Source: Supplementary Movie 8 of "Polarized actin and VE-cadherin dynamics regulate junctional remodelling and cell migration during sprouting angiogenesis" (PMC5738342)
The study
The authors use cultured human umbilical vein endothelial cells (HUVECs), retinas and a bead sprouting assay to study how cell junctions, the cytoskeleton and cell shape behave when vessels grow, and what the growth factor VEGF does to them.

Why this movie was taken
It follows the junction protein VE-cadherin live around VEGF addition (50 ng/ml in the paper). Confluent HUVECs express VE-cadherin-EGFP (green), which reports where this cell-cell adhesion protein is; brightness also depends on how much each cell expresses. Spinning disc microscopy. Left panel: control before VEGF; right panel: immediately after VEGF, apparently the same field. Each panel has its own clock (hh:mm): left 00:00 to 00:32, right 00:00 to 02:44. The panels may not play simultaneously, and the movie may pause. Scale bars 20 µm. Arrows and outlines are added by the authors. The supplementary description names EGFP-p20 as the marker, but the label in the frames and the main text say VE-cadherin-EGFP.

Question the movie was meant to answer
Does the distribution or behaviour of VE-cadherin at the junctions differ before and after VEGF, and if so how, when and where?

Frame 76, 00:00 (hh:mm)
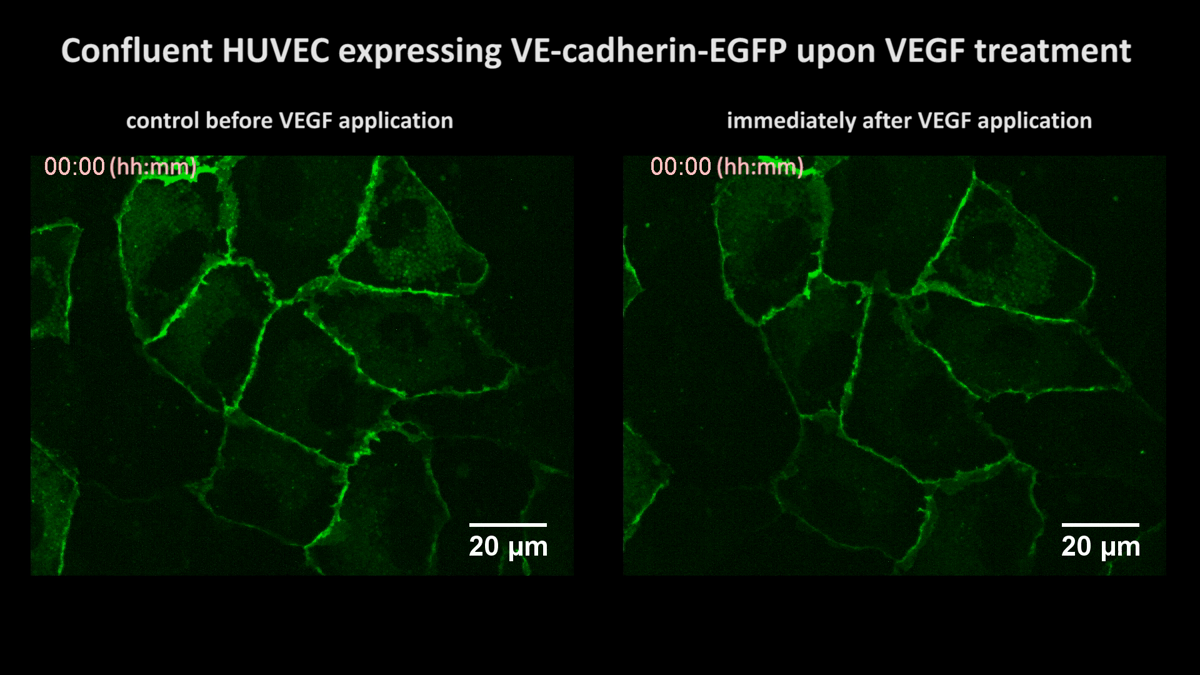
These endothelial cells form a monolayer held together by VE-cadherin, which binds VE-cadherin on the neighbouring cell and, as known from other work, links through catenins to cortical actin. This junction must seal the sheet yet stay remodelable, so that cells can move past one another without separating. VEGF, acting mainly through VEGFR2, is known to alter both actin dynamics and cadherin adhesion; the experiment asks how junctional VE-cadherin responds.

At both clock zeros the cells remain joined, with VE-cadherin concentrated along their borders. Expression is mosaic, so dim borders need not be weak ones. The fine puncta around the unlabelled nucleus of the upper-right cell are probably VE-cadherin in secretory or endocytic vesicles.

Before VEGF, many junctions are thick and serrated, suggesting uneven pulling by actin. At the start of the VEGF sequence, several borders are thinner and straighter, but others widen into faint sheets: beside the upper-left cell, at the central cell's lower border and near vertices. These may be VE-cadherin plaques where neighbouring membranes overlap, perhaps after small Arp2/3-driven lamellipodia, though actin is not labelled. Because the cells kept moving between recordings and bleaching may dim the signal, these differences cannot yet be credited to VEGF.

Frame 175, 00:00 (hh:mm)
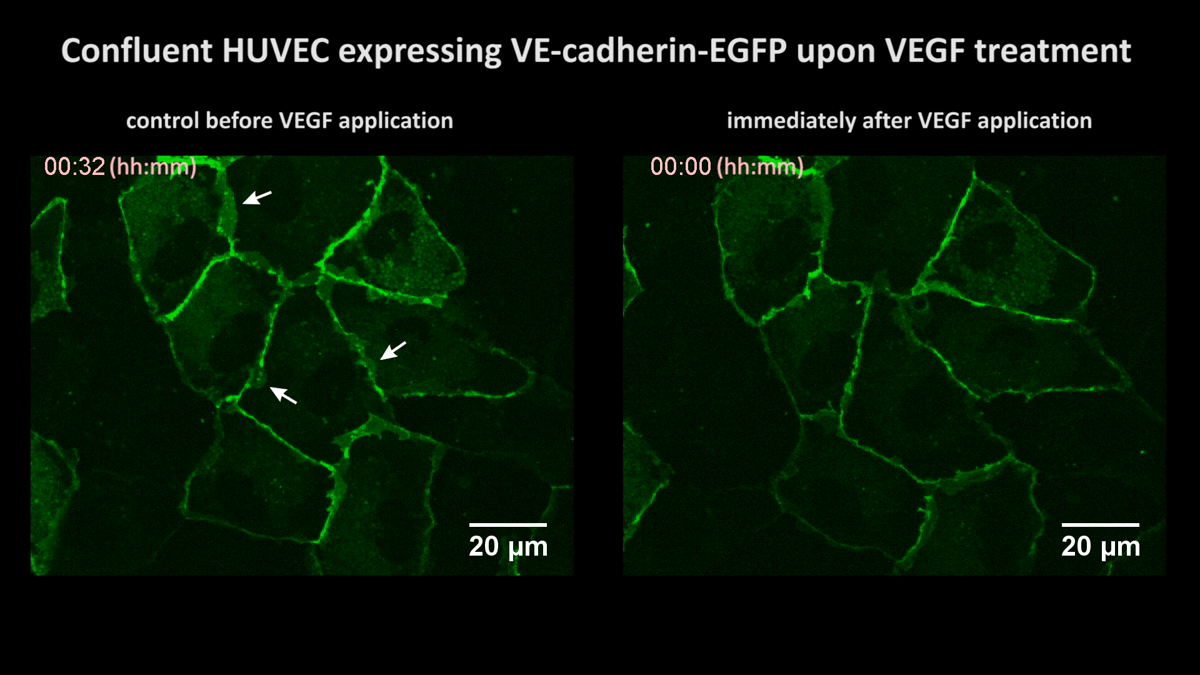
Before any VEGF, these cells already remodel their junctions, locally and within minutes, while VE-cadherin keeps neighbours joined. At the central cell's lower-right corner the spiky seam softens by about 00:11 and spreads by 00:22 to 00:25 into a broad triangular VE-cadherin plaque of about 100 µm², which has started to condense along its lower edge by 00:28. The upper-left cell's right border stays a thin, serrated band until about 00:16 and widens from 00:22 into the smooth, faint sheet marked by an arrow; smaller bulges appear at the other two arrows. A small actin-driven lamellipodium probably slides under or over the neighbour, so that new VE-cadherin bonds form in the overlap, as described for junction-associated lamellipodia (PMC7815704).

Fingers exist too: one points into the cell beneath the upper-left cell from the start and has shortened by about 00:25. At the central cell's upper tip the borders converge, then separate after 00:16 with faint VE-cadherin between them.

Sheets at the start of the VEGF sequence match this basal activity; the test is whether they become more frequent or larger.

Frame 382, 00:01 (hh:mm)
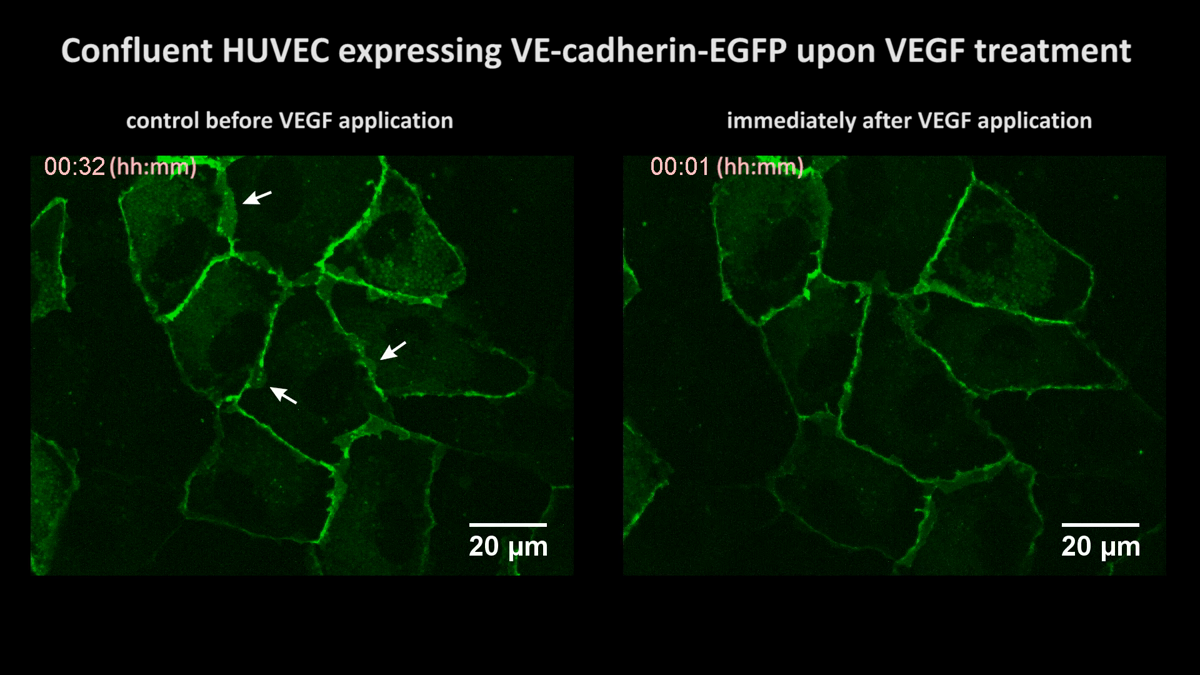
One minute into the VEGF sequence, the cells have not visibly reorganised their junctions. VE-cadherin keeps the same pattern: narrow lines along the central cell's sides, bright clusters between the upper-left cell and the cell below it, and faint sheets beside the upper-left cell, at the upper vertex and along the central cell's lower border. Slight changes in the outlines of these sheets and in the small spikes near the vertices are no greater than the basal activity before VEGF. No gap opens, and VE-cadherin is not evidently lost from the borders.

This does not mean that the cells have not sensed VEGF. In HUVECs studied elsewhere, activated VEGFR2 at the cell surface peaks about five minutes after VEGF-A165 (PMC4874356), and actin remodelling and cadherin redistribution would be expected to follow. Signalling may therefore have begun, but this reporter cannot show it. These first frames serve best as the VEGF sequence's own baseline.

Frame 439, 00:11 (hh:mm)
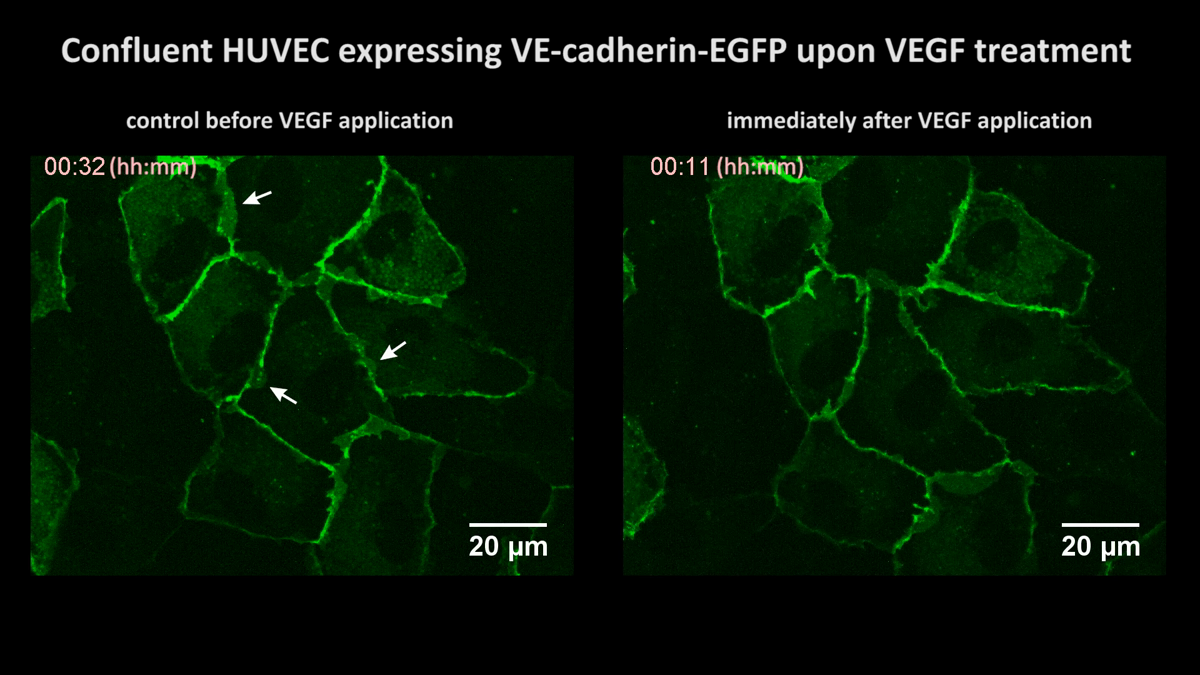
Within ten minutes of VEGF, the cells are remodelling several junctions at once, and VE-cadherin sheets form at some borders while they collapse at others. Along the central cell's lower border, the sheet broadens progressively to about 6 µm wide, and a smaller one appears low on its left border by about 00:06. This fits one cell's lamellipodium sliding across its neighbour, with VE-cadherin bonds forming in the overlap.

Elsewhere the overlap resolves: the band beneath the upper-right cell narrows into a bright line by about 00:06, and the smooth sheet beside the upper-left cell shrinks by 00:09 to 00:11 to a jagged, spiky border with a small faint patch left next to the nucleus. VE-cadherin probably clusters and joins the junction as the overlap withdraws.

At the central cell's lower-left vertex, a short border shortens to a point, so neighbours are shifting while attached. No clear gap opens. The timing fits a VEGF response, but each event resembles basal activity, and the lower sheet is still no larger than the control's corner plaque; only greater frequency or persistence would distinguish it.

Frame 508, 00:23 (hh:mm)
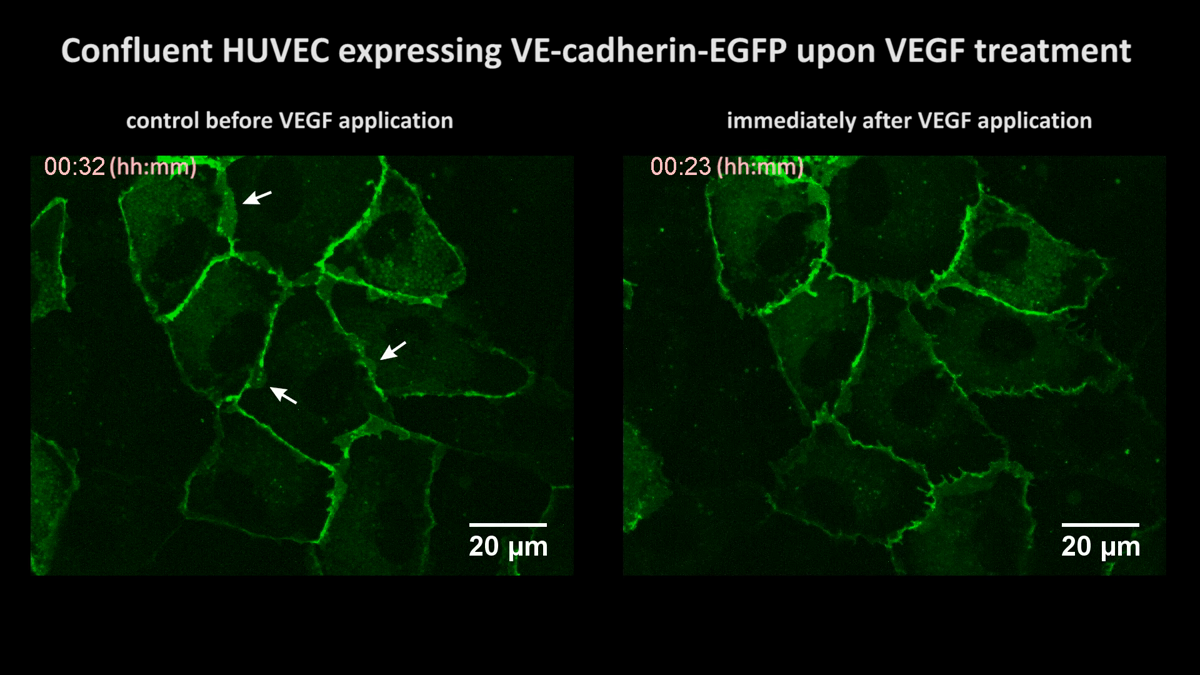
The cells are now shifting many junctions together: borders that were fairly smooth at 00:11 become toothed, with short VE-cadherin spikes across the cell edge. The change builds gradually from about 00:16 and is clear by 00:23 along the central cell's border with the cell below, its right border and the lower edge of the elongated cell to its right. The spikes may mark VE-cadherin clusters aligned with actin bundles, or membrane fingers left as overlaps withdraw. Strong pulling is not required: when ROCK is inhibited in the same study's companion movie, such fingers persist and lengthen.

Protrusion continues alongside. The patch left beside the upper-left cell's nucleus first dims, then spreads again by 00:23, and the cell below the central cell spreads a broad, ragged VE-cadherin edge at its upper left. The plaque under the central cell persists but becomes spiky.

This breadth fits VEGF raising junctional actin activity better than isolated basal events, although serrated borders existed before VEGF. No clear gap opens.

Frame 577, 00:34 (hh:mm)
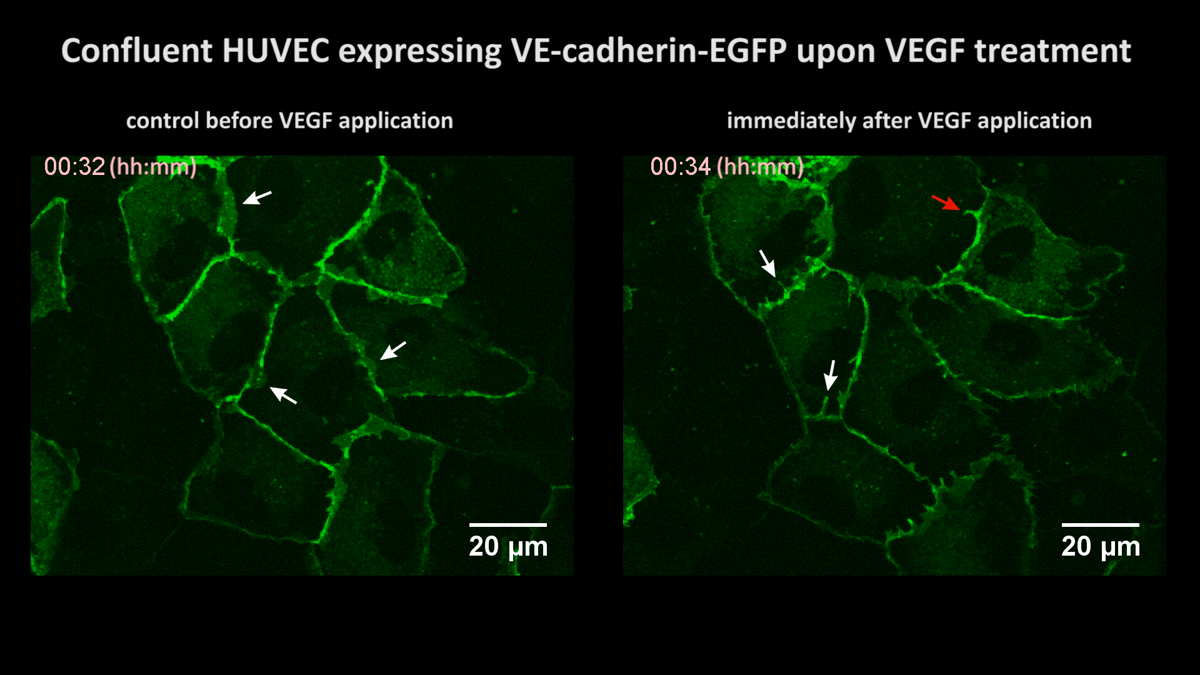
The cells keep remodelling while attached, and VE-cadherin is increasingly drawn out into fingers that reach across borders. The cell beneath the upper-left cell, which had narrowed to a point at its lower end, regains an edge: from about 00:24 a short border opens there and reaches roughly 10 µm, straight, by 00:34, so the earlier shortening was reversible. From about 00:26 a VE-cadherin finger, some 5 µm long, projects from it into that cell. Above, its border with the upper-left cell grows more jagged, and a hooked spike forms on the upper-right cell's left border.

These fingers, lasting several minutes, are probably membrane still held by VE-cadherin bonds as a lamellipodium withdraws, or clusters drawn out along actin. The faint patch on the upper-left cell's right border also persists and lengthens, so overlap continues elsewhere.

Branches now leave the VE-cadherin borders roughly 25 to 55% more often per unit length than before VEGF, whereas the first ten minutes stayed near the control level. That supports an induced response, though expression differences and the lack of a parallel untreated control limit the claim. No clear gap opens.

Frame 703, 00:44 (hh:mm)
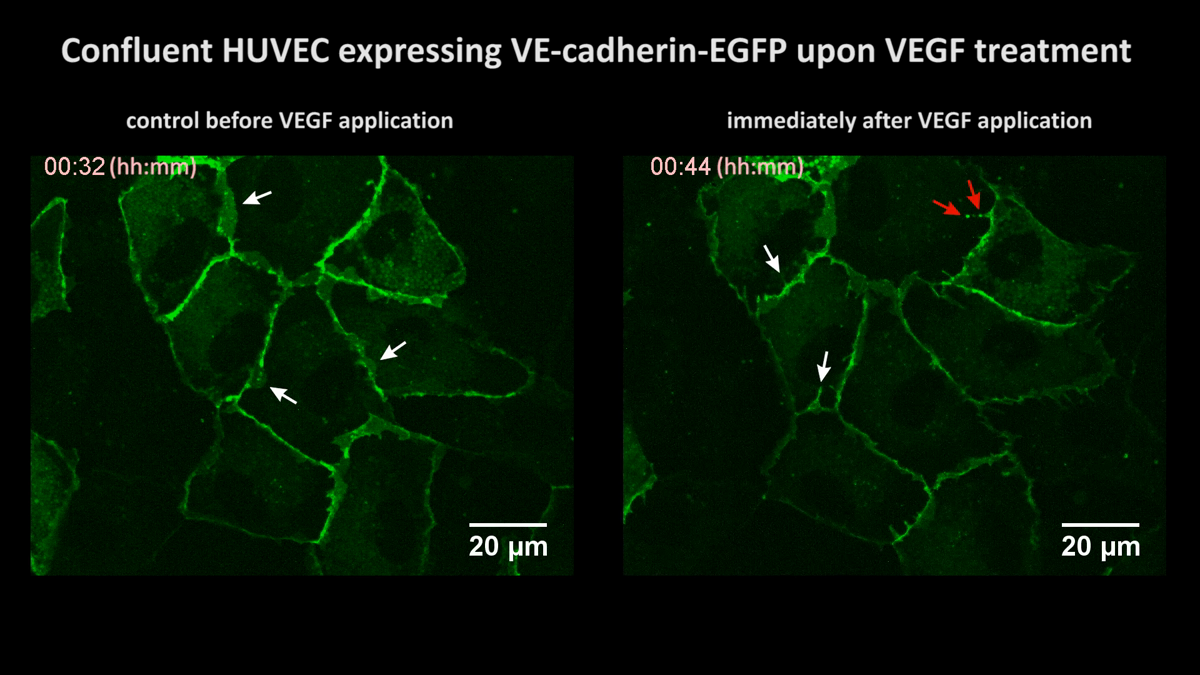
The cells now resolve some VE-cadherin fingers and overlaps while holding others, and one finger fragments. The hooked spike on the upper-right cell's left border reaches further over its dim neighbour by 00:40, then becomes a short row of separate puncta by 00:44. A membrane tether probably thinned and broke up, leaving VE-cadherin clusters that may be endocytosed by either cell; without a membrane or endosome marker, beads along an intact, dim tether remain possible.

Near the lower vertex of the cell beneath the upper-left cell, the finger instead persists and its base broadens into a small web. Below the central cell, the ragged VE-cadherin sheet gathers into a narrower border, and as it does so its end comes away from the central cell's lowest vertex: from about 00:37 to 00:41 roughly 2 µm there lacks VE-cadherin, and the lines meet again by 00:45. This is either a small gap that reseals or an overlap too poor in VE-cadherin to show. The sheets at the upper vertex and on the upper-left cell's right border remain.

Adhesion is thus lost and regained only locally, and nothing here shows that VEGF caused it.

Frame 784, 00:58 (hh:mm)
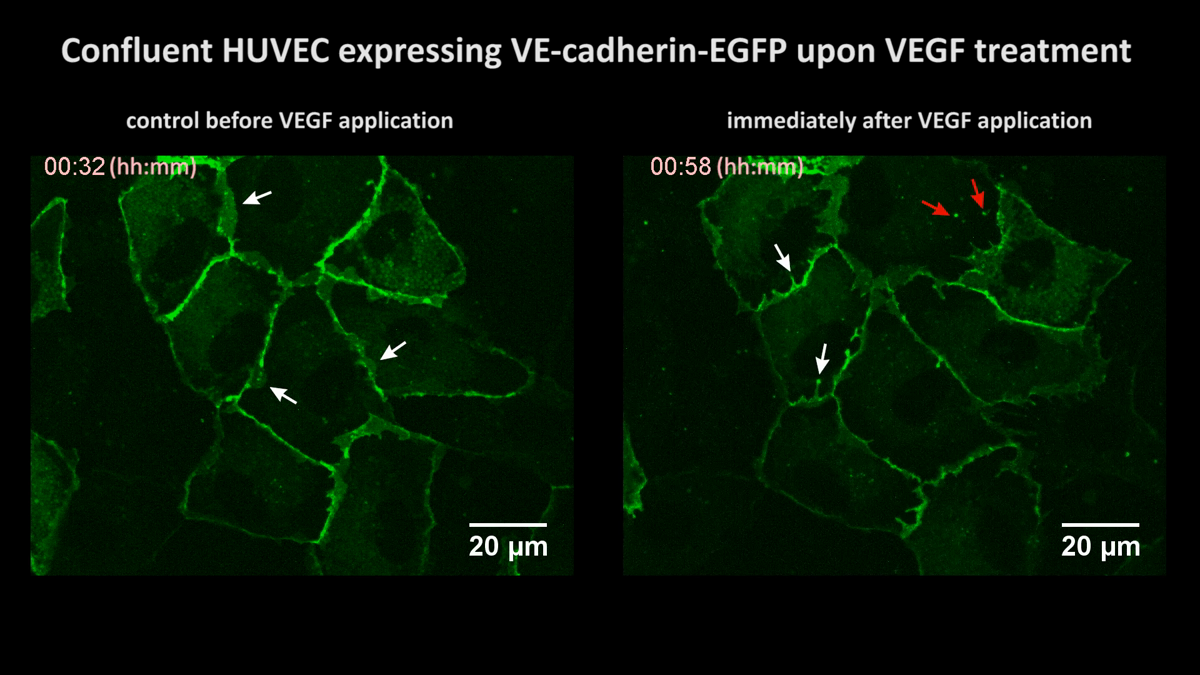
The cells are breaking formerly continuous junctions into fingers and clusters, and one finger beside the upper-right cell sheds VE-cadherin twice. The outer punctum is free by about 00:45 and drifts into the dim neighbour's territory. The inner bead, equally bright throughout, stays as the tip of a short stub on the retreating edge until about 00:57, when it also comes loose; the two are then about 7 µm apart. Repeated scission strengthens the case for broken tethers. In HUVECs elsewhere, whole VE-cadherin is pulled into the neighbour in this way (trans-endocytosis, PMC3946293), but vesicle entry is not shown here.

The same upper-right cell loses much of its bright line on that side, where VE-cadherin spreads over a fainter area fringed by spikes. Its lower border stays continuous, so the change is local.

The cell beneath the upper-left cell keeps its lower finger, now a thin stalk with a VE-cadherin tip, and its right border splits into a small loop by 00:53. Spikes also lengthen at the central cell's lowest vertex. The neighbours otherwise appear attached, although dim expression could hide small gaps.

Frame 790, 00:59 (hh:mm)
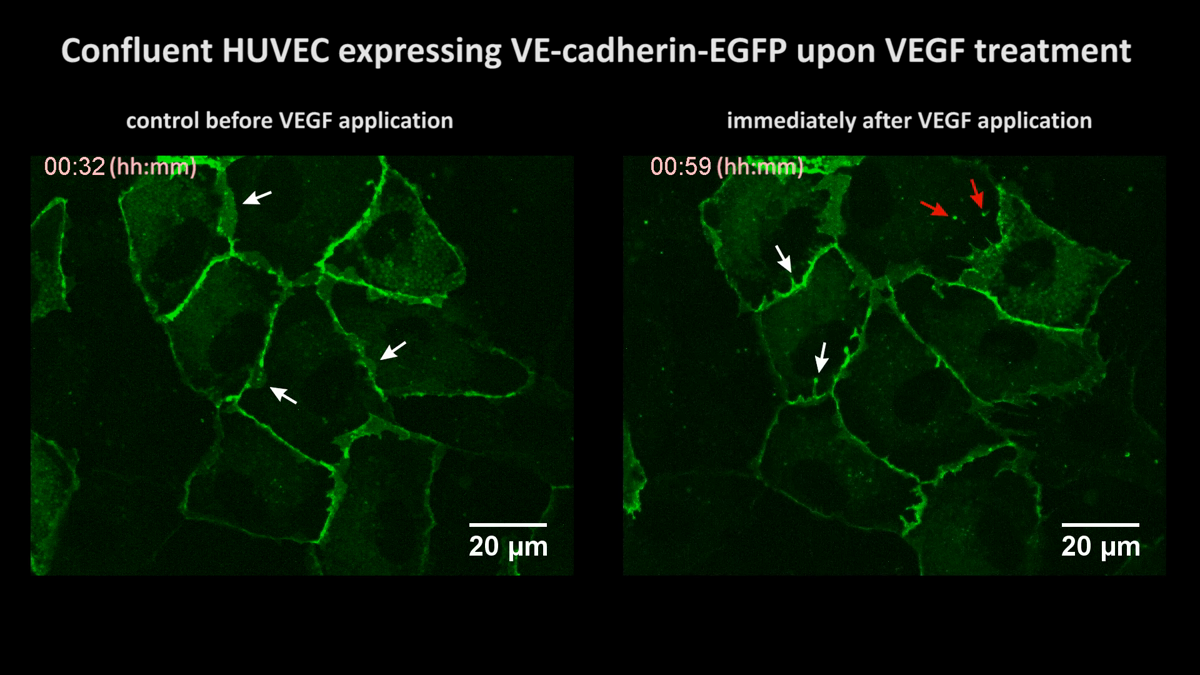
Over this minute the cells do not visibly reorganise their junctions, and the VE-cadherin fingers keep their form. The stalk and VE-cadherin-rich tip in the cell beneath the upper-left cell, present for about half an hour, keep their length, as does the finger on its upper border. Along that cell's right border, the bulb and forked projection change shape only slightly. This persistence suits membrane fingers held by adhesive bonds or supported by actin, though neither is shown directly.

The inner punctum beside the upper-right cell has only just come loose and still carries a short tail pointing back toward that cell, as expected of a freshly cut tether. Both puncta shift by less than about a micrometre. That is slow compared with sustained motor-driven vesicle transport known from other work, but vesicles often pause, and fragments still at the surface could also sit still. The neighbours still appear attached.

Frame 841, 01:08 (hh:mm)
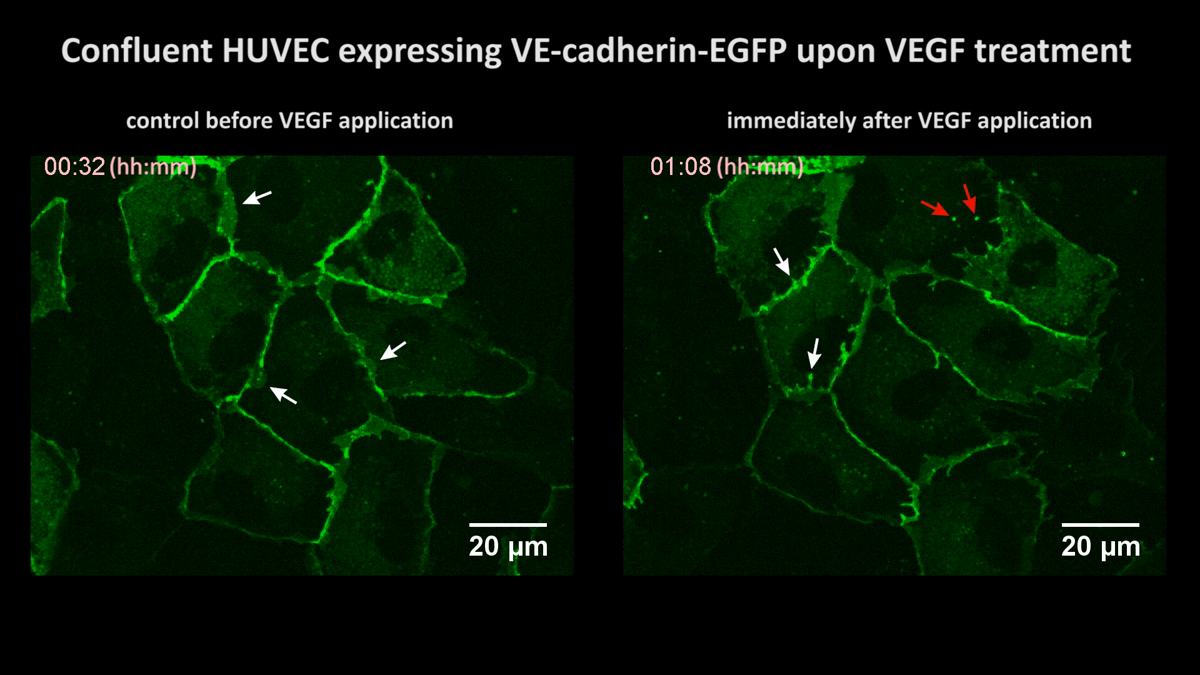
The cells are spreading new overlap at one border while reshaping their VE-cadherin fingers. Below the short lower border of the cell beneath the upper-left cell, a faint VE-cadherin sheet appears from about 01:01 and reaches roughly 4 µm into the cell below by 01:05, which fits a small lamellipodium forming new bonds there. On the other side of the same border the finger shortens from about 5 to 4 µm and its stalk thins, but the stalk stays attached to its VE-cadherin tip. A finger can thus shrink without breaking. On that cell's right border, the bulb thickens into a forked spur, and the upper finger shortens.

Beside the upper-right cell, the freed inner punctum rounds up and moves roughly 2 µm further from that cell by about 01:03, then pauses. Such run-and-pause motion fits an endocytic vesicle carried by motors within the neighbour, but surface drift is not excluded. The source cell's edge is now a fringe of spikes around a broad faint area; the labelled neighbours still appear attached elsewhere.

